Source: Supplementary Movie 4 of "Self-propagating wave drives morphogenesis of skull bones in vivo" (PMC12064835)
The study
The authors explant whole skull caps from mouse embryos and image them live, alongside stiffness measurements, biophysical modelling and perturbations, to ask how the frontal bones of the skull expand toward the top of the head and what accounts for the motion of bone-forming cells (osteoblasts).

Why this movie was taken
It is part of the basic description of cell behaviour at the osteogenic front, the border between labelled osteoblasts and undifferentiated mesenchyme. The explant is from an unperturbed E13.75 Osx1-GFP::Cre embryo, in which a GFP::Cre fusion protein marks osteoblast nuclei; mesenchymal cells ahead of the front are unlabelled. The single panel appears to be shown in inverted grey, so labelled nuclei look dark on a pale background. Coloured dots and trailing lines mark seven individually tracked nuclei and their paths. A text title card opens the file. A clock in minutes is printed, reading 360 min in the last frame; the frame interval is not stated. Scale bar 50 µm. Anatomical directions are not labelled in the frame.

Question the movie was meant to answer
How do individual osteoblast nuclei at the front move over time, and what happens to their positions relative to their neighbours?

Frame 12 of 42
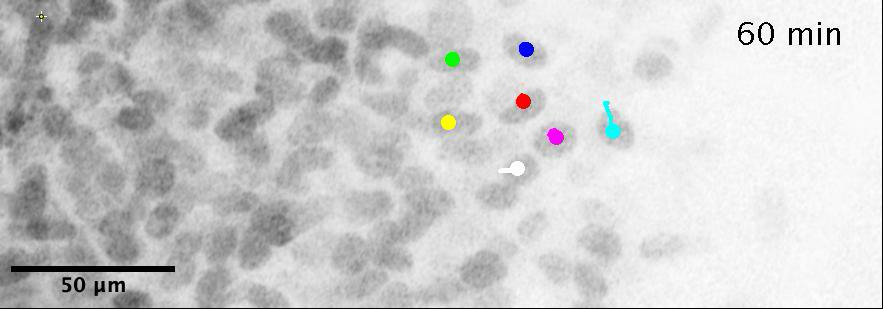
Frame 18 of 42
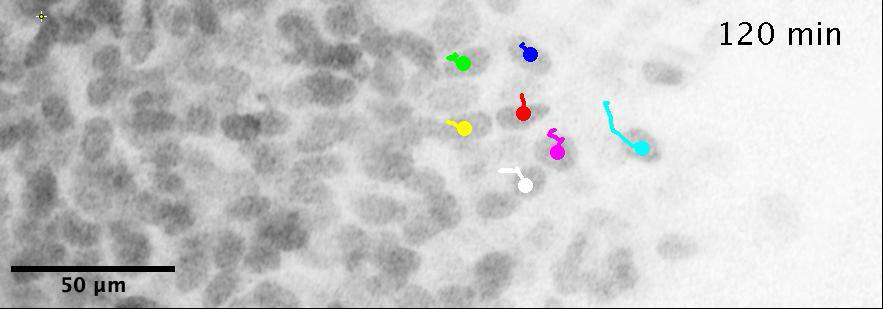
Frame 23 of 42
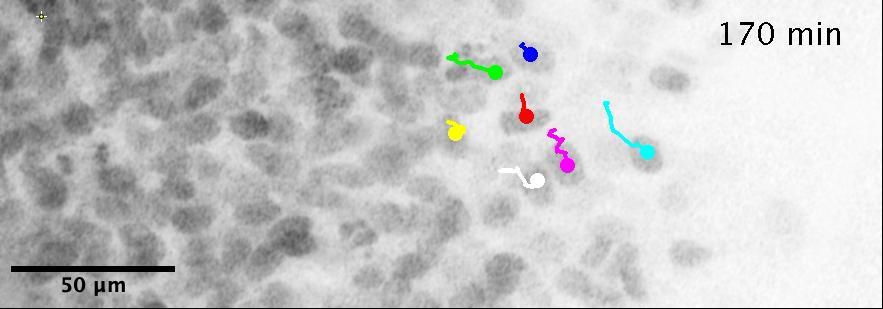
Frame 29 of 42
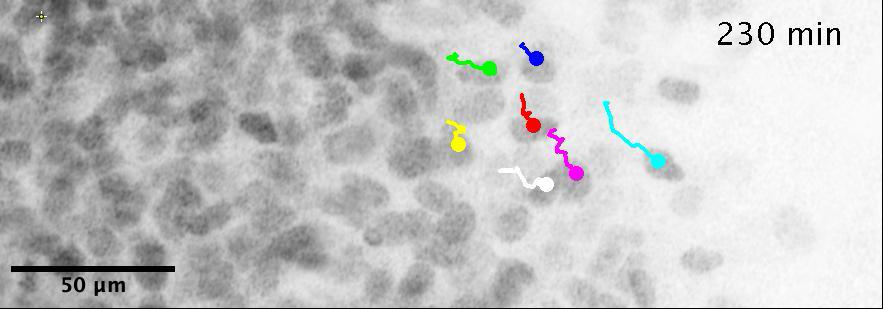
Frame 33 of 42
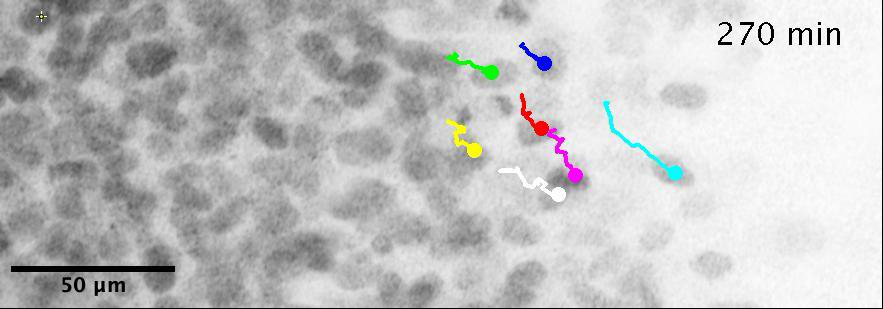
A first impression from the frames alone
A labelled cell out in the mesenchyme moves outward at about the same speed as the bone behind it. By rough measurement from the contact sheets, the faint forward nucleus moves about 12 µm outward and about 5-7 µm along the front between 20 and 270 min. A dark interior nucleus moves about 11-12 µm outward between 120 and 360 min. Both are therefore near 3 µm/h, although one is in dense bone and the other is isolated ahead of it. The notes call the bone's motion carriage or drift but never use this forward cell as a reference. If it shows how the mesenchyme moves, the front is not crawling over stationary mesenchyme here. Either the whole layer translates, by coordinated tissue flow or explant drift, or the forward cell happens to migrate at matching speed. This bears directly on how the front advances.

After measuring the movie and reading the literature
Cells ahead of growing skull bone move too
In films of explanted embryonic skull caps, the few faintly labelled cells that lie ahead of the growing bone move outward at roughly the bone edge's own cell speed, but the unlabelled tissue around them cannot be seen, so whether the whole layer flows, the explant spreads or the sample drifts is untested.

Does the bone edge push into stationary mesenchyme, or does the tissue ahead move too? The decisive tests, an all-nuclei label and fixed fiducials, cannot be run on these files. Only Osx1-GFP-positive cells are visible, so nothing here shows how unlabelled mesenchyme moves.

The observation itself holds, for one nucleus in Movie 4. From 20 to 270 min it moved 10.7 µm outward and 9.0 µm along the front, while the interior field moved 12.6 and 6.6 µm. The dark interior nucleus moved 11.2 µm outward from 120 to 360 min. The tracker recovered a synthetic shift. The match is to the average, not to each edge cell: 3 of 8 edge nuclei were within 1 µm/h of the forward nucleus, and the range was 0.6-4.9. The forward nucleus also brightened about two-fold, uncorrected for general brightening, and divided at 280-300 min.

Movie 4 alone cannot separate tissue flow from drift: its interior field is almost flat, distant regions share jitter, and no drift correction is described. In the other three nuclear movies, forward cells also go outward (71, 75 and 8 track segments, not unique cells). In Movie 2 they run at 11-13 µm/h against 11-16 at the edge; in Movie 3 at 5-9 against 6-10; in Movie 5 at 5.9 against 5.4 in one window. Only Movie 2 has a strong within-frame gradient, 3 to 16 µm/h, which rigid drift cannot produce. Movies 3, 4 and 5 are flat or decline outward, which drift or spreading would also give. Motion slows over hours in Movies 2, 3 and 5, as a spreading explant might. A few Movie 5 tracks contradict co-motion (2.5 against 7.6, n=1; 0.4 against 2-4, n=2).

The best reading, at about even odds, is that forward labelled cells are carried in a broad outward flow shared with the bone edge, with an unknown part from drift or spreading. Active migration at a similar speed is less likely but untested.

The source paper partly contains this. Its model gives progenitors and osteoblasts a shared flow, and Figs 3C, 4P and S5C draw velocity ahead of the front. Its measured points stop at the front, and isolated forward cells are used as evidence of differentiation. Fig. S4 was read only as a legend. Co-motion ahead does not conflict with the claim that the front outruns its cells. Searches found no other measurement. What remains new is modest: a first look at labelled-cell speed where the model had no data.

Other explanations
(1) Rigid stage or explant drift. For: Movie 4 is nearly flat at ~3 µm/h, against ~13 for the paper's tracked front cells; distant interior parts share jitter (correlation 0.42-0.51; forward with interior 0.36/0.28); no drift correction or fiducials in the Methods text read. Against: edge nuclei differ by up to 4 µm/h, and Movie 2 has a gradient, though a uniform offset within Movie 2 is not excluded. About 0.35 as main cause in Movie 4; about 0.1 as sole cause across the set. (2) Explant flattening or spreading on the membrane. For: motion slows over hours in Movies 2, 3 and 5, and could also give Movie 2's gradient. Against: early peak at the front in Movie 2. About 0.3. (3) Active migration of forward cells at a matching speed. For: they already express Osx1, and the cyan edge nucleus outruns the field. Against: similar speed in 4 of 4 movies. About 0.15, untested. (4) Forward cells in another layer of the maximum projection: no depth information; about 0.1. These overlap and are not mutually exclusive.

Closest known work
Nearest: PMC12064835 (opened; source). Same: tissue, cells, shared-flow model with velocity ahead of the front, isolated GFP cells there. Different: speed measured only at and behind the front. What is left as new is small: speeds of sparse GFP-positive cells ahead of the front in 4 movies, broadly in line with its model just ahead of the front, without a drift control. PMC6303328, Prickle1 and frontal bone (opened by keyword passages): infers a role for precursor migration from mutants and markers; no live tracking in the passages read. PMC11348062, advection-like cell flow in tumour invasion (search opening only, not opened): similar idea, other system. Seven title/abstract searches returned no openly licensed measurement of velocity ahead of the osteogenic front.

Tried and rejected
First tracking of the other movies gave nothing; redone at reduced resolution with forward-backward checks. OpenCV unavailable. Movie 3 seams as fixed reference: positions scatter by about 10-17 px apart from one misdetection (up to 56 px), too coarse for use. Per-column time-matched averages failed in the first four columns. Measurements against my reading: Movie 5 single forward track at 0 h and 0-30 µm, 2.5 vs 7.6 behind (n=1), and late far-right tracks 0.4 vs 2-4 µm/h (n=2); pooled Movie 5 at 0-30 µm 3.4 vs 4.7 behind (n=10); Movie 3 at 60-100 µm 7.0 vs 9.9; Movie 3 fastest in the interior, not at the front; 5 of 8 Movie 4 edge nuclei do not match the forward one. Front positions use a fixed intensity threshold, so brightening inflates front speeds (22, 10.3, 9.0 µm/h); used only to place tracks.

